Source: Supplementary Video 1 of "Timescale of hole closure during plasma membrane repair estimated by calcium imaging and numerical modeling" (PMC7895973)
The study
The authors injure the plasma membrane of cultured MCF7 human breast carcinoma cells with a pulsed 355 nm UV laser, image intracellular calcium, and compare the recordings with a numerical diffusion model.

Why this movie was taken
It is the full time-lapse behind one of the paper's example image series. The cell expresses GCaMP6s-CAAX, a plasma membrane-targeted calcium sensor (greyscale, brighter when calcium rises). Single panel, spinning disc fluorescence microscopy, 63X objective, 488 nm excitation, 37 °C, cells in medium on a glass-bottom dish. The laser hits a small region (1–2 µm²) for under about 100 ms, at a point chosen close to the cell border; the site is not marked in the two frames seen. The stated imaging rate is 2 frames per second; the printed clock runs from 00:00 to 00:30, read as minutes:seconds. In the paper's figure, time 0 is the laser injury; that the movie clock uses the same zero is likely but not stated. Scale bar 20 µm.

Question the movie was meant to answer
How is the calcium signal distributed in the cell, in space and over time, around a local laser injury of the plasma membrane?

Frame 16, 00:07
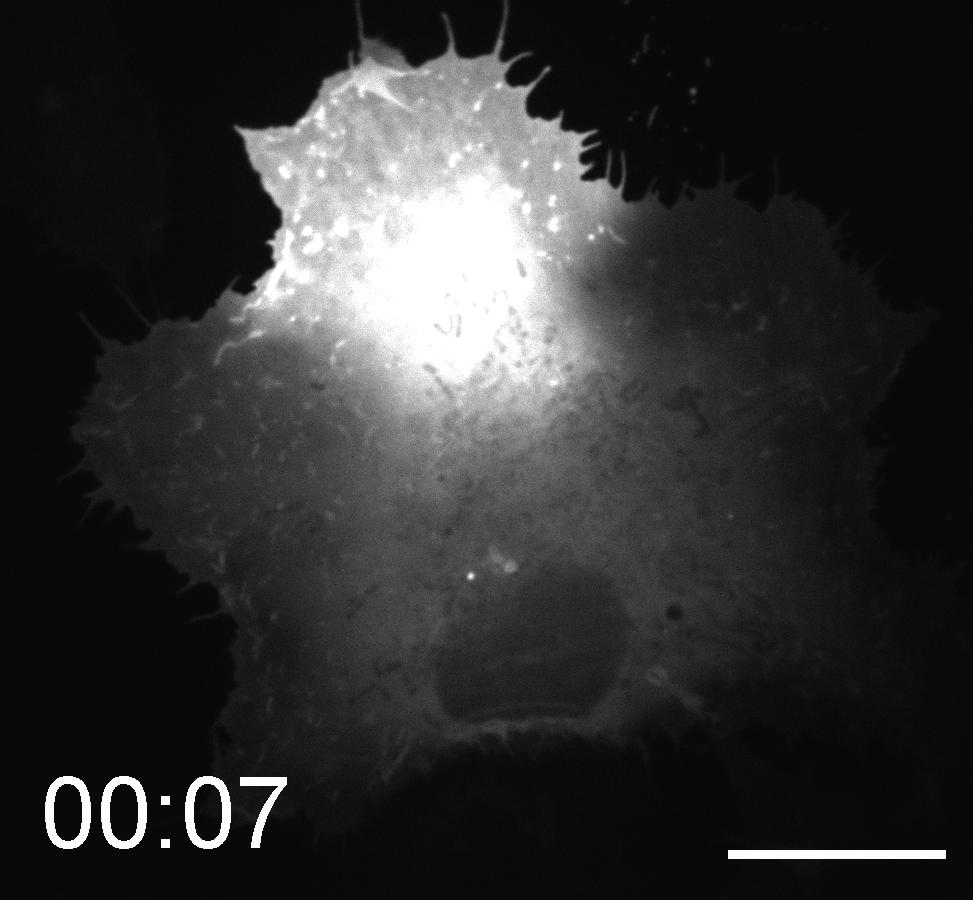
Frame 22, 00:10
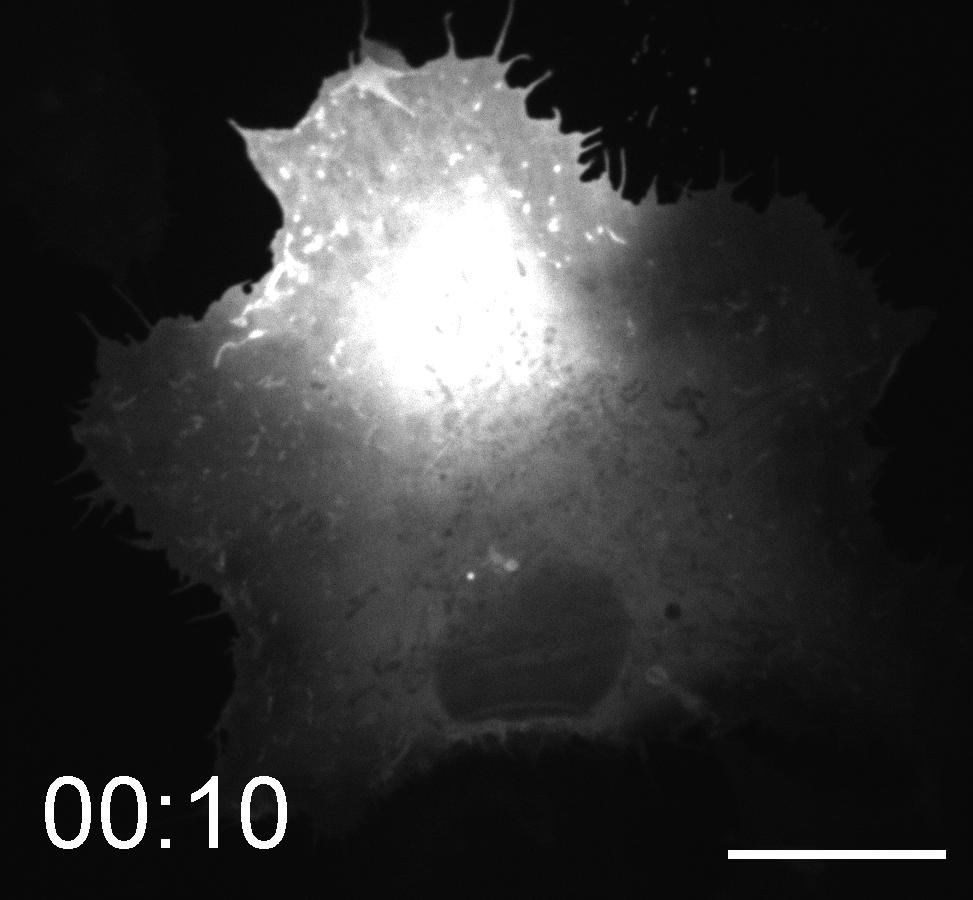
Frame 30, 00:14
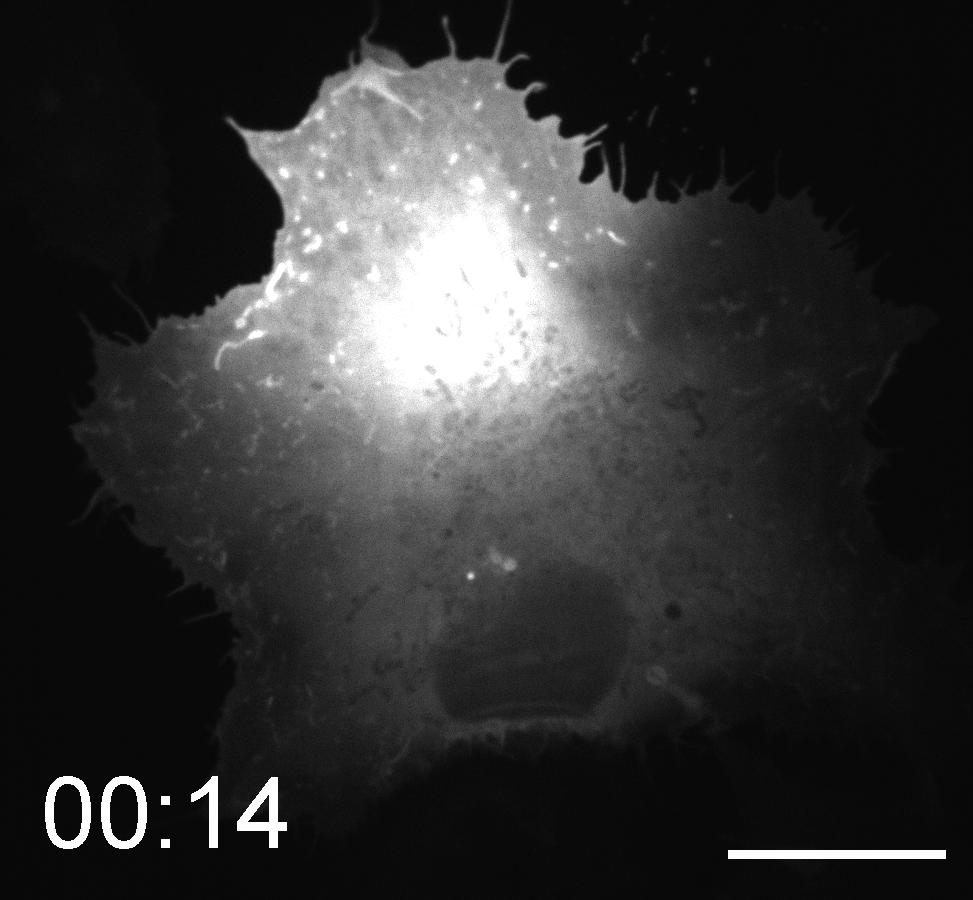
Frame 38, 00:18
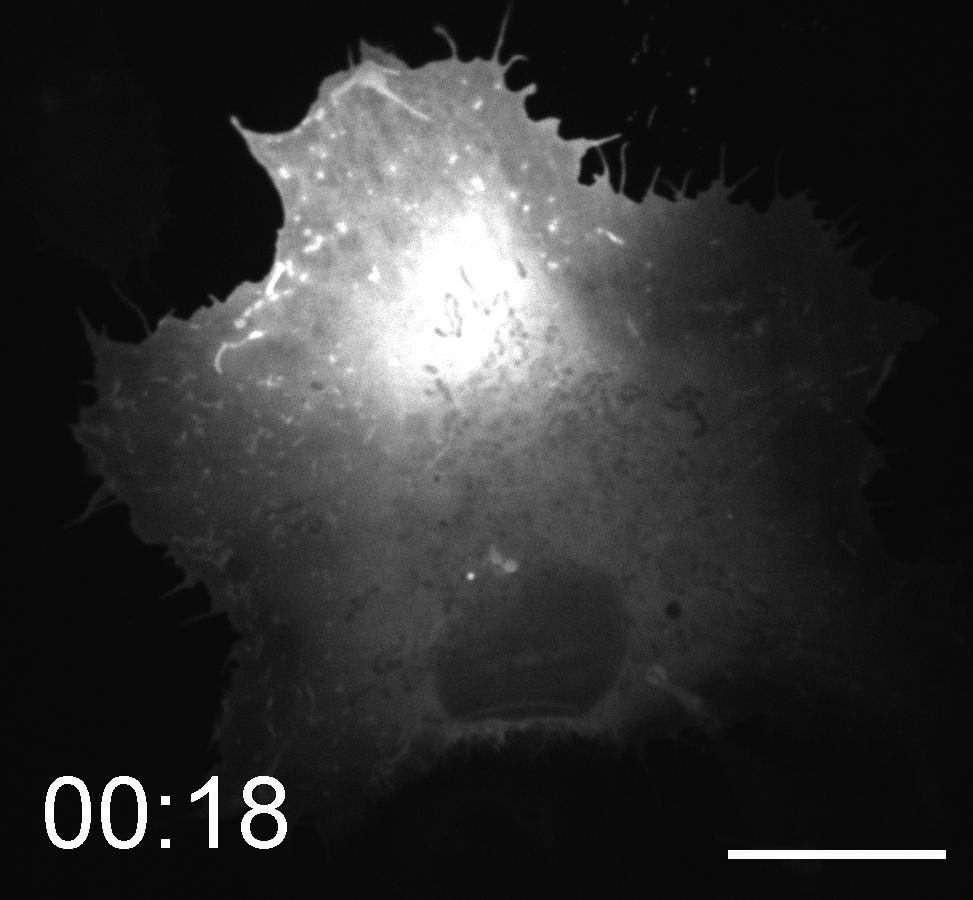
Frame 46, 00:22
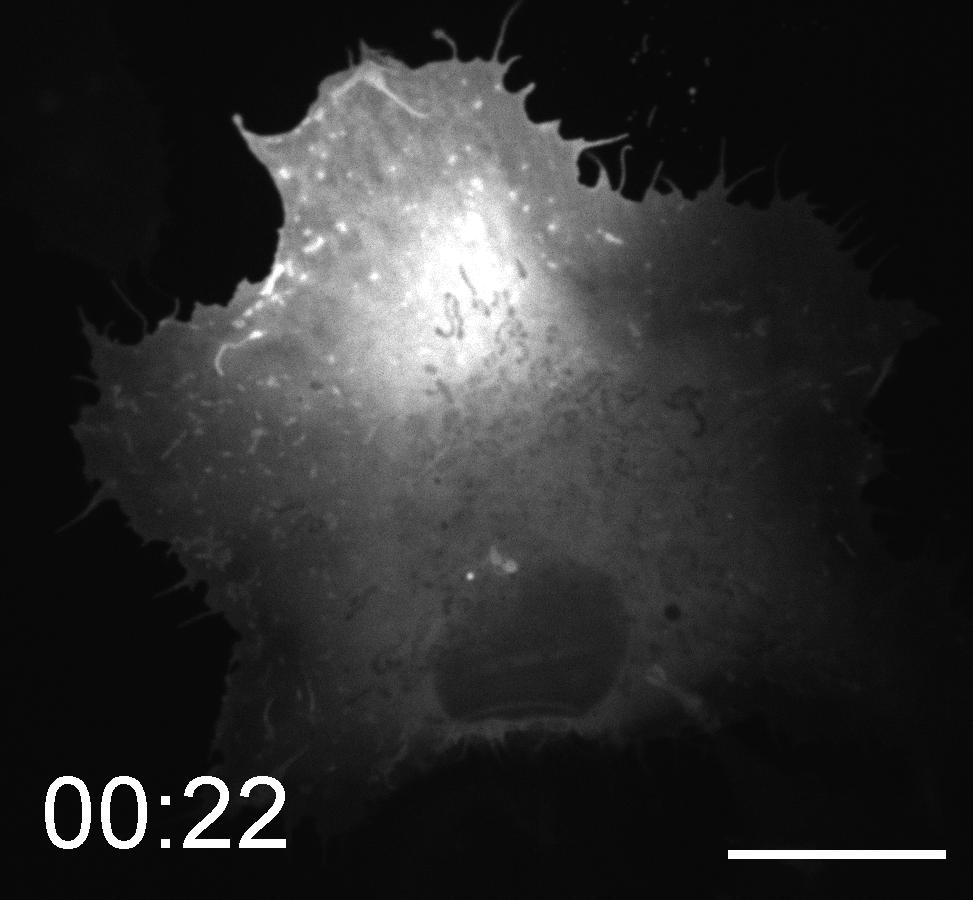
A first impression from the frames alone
The calcium border stalls and stays pinned at the lobe base for about 20 s although a large gradient remains. Seen: the front covers about 30 µm in the first 10 s. After frame 22 its border barely advances and then retreats, while the lobe is still some four times above rest at the end and the perinuclear cytoplasm stays near rest. Inference: a single constant diffusion coefficient fitted to the early front (order x²/4t, near 28 µm²/s from the distances in the notes) would let the remaining calcium travel tens of µm further in the last 20 s. Dilution into the larger body could hide part of this, but the pinning suggests that diffusion becomes effectively slower as calcium falls (unfilled high-affinity or immobile buffer, including the sensor itself), that removal sets a short decay length, or that the narrow lobe base limits exchange. Sensor cooperativity could also turn a shallow gradient into an apparent border. This state-dependent mobility is the feature most likely to separate buffer models.

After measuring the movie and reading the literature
Wound calcium stops spreading, then shrinks back
In one laser-wounded cell, calcium spreads about 35-40 µm in roughly 10 seconds, stops, and shrinks back; fixed-rate diffusion plus removal of calcium can reproduce this, although a slowing effect of calcium-binding molecules is not excluded.

What could not be tested comes first: this is one cell in one clipped 8-bit movie, no second cell movie exists, and no pump inhibitor or thickness measurement is available. Cause is inferred from model fits.

A laser wound at the tip of a lobe lets calcium into an MCF7 cell. The first reader saw the bright region stop near the lobe base and proposed that calcium becomes less mobile as its level falls, that removal limits it, or that the narrow base holds it.

The stop is real. The contour at 1.5 times rest moves from 15.5 µm at 2 s to 36.5 µm at 10 s, waits until 18 s and draws back to 31.5 µm by 30 s; 4 of 4 thresholds behave this way, and 8 of 8 measurable directions end short of their maximum. It is not one synchronous stop: three flank sectors keep creeping until 16-21 s. Nor is it pinned at the base: the front is an arc that has passed the constriction.

Fixed-rate diffusion with removal, in the real outline and through a steep sensor response, reproduces advance, stall and retreat (rms log error 0.082). Turning removal off sends the contours to the edge of the measured range. Diffusion alone keeps advancing at 1.5. A saturable buffer without removal does better than my first fits showed: 0.118-0.124 after longer searches. It makes the front stall, but gives no retreat at the 1.5 contour. So removal is needed for the retreat, whereas the stall alone does not identify the mechanism. Buffer plus removal fits as well as removal alone, so state-dependent mobility is unnecessary here but not excluded.

Several results count against the simple account. The real front stops about 3 µm more sharply at 10 s; a fit to the first 15 s predicts later frames less well; the published D without a buffer fits worse. The fits prefer an influx of about 2 s, and the time of the summed peak moves from frame 23 to 32 when clipped blocks are left out, so I do not link the stop to hole closure.

The source paper already states that in its fixed-diffusion, constant-removal model the front stops expanding after closure, and an example recording is plotted with a shoulder that draws in. It does not track the contour in a real cell or name the retreat. The observation is sound; its explanation is most likely ordinary.

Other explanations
1. One D, no removal: in 4 of 4 fits to all frames that converged the F/F0=1.5 contour is still advancing at 30 s (40.5-42.5 µm) or rms is 0.157-0.165 (3 fits in those calls, plus one failed fit in a check at 0.311, also still advancing). Under 5%.
2. Saturable immobile buffer, no removal: stronger than my first fits suggested. Early fits 0.141-0.151; better searches 0.118-0.124 (D 106-185). It DOES reproduce a stall (2 contour near 31.5-32.5 µm from about 15 s) but not the retreat: at 30 s the 1.5 contour is at its maximum, 37.5-38.5 µm, in the three better fits. As sole cause about 5%.
3. Buffer plus removal: not excluded; fits equal to removal alone (0.081 against 0.0817). Note that the run labelled 'buf only' in a check kept a pump by mistake and counts here (0.083). About 25% that buffer slowing is a real contributing part.
4. Narrow lobe base: arc stops beyond the constriction in 8 of 8 sectors. About 3%.
5. Display clipping or sensor steepness alone: stall at 4 of 4 thresholds; steepness sharpens the border but did not remove the need for removal. About 5%.
6. Bleaching: far field loses 13%; brighter sensor may bleach faster (inference) and add to the lobe's decline, but is too small to take uncorrected F/F0 near 35-37 µm from 1.78 to 1.04. Not modelled.

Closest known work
PMC7895973 (source, opened): nearest. Same cell; states for its model that the front stops after closure with constant D and removal, and plots radial profiles that draw in. Left over here: contour tracking in this one cell, and fits with outline and sensor response.
PMC13679644 (opened, passages): theory of bound-calcium fronts with buffer saturation; a bulk uptake term narrows profiles, which then 'saturate' with time. Same principle; neurons, channels, milliseconds.
PMC4335178 (opened, passages): review of immobile buffers slowing calcium diffusion and prolonging microdomains in neurons; supports the rival as plausible, no wounds.
PMC9496938 (title and opening only): calcium microgradients and membrane pumps.
PMC13738708 (title and opening only): wound wave ending at a boundary across many endothelial cells, not within one.

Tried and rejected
Models: diffusion alone; with linear removal; saturable removal; immobile buffer; buffer with either removal; brightness-derived thickness; early-frame-only fits; D fixed at 6, 15, 27; influx fixed at 2, 6, 10.75 s; wider D range for buffer models. Dropped from my first version: that the stop coincides with hole closure (clipping moves the peak), that a buffer alone fits clearly badly (better search), and that the pattern is uniform in time across directions. All fits are short local searches, so I do not claim the published D is wrong or that D is measured. Part of a check (fits) ran out of time and was rerun in checks. Pump inhibitors, other dyes, raw data and cell thickness: not available.

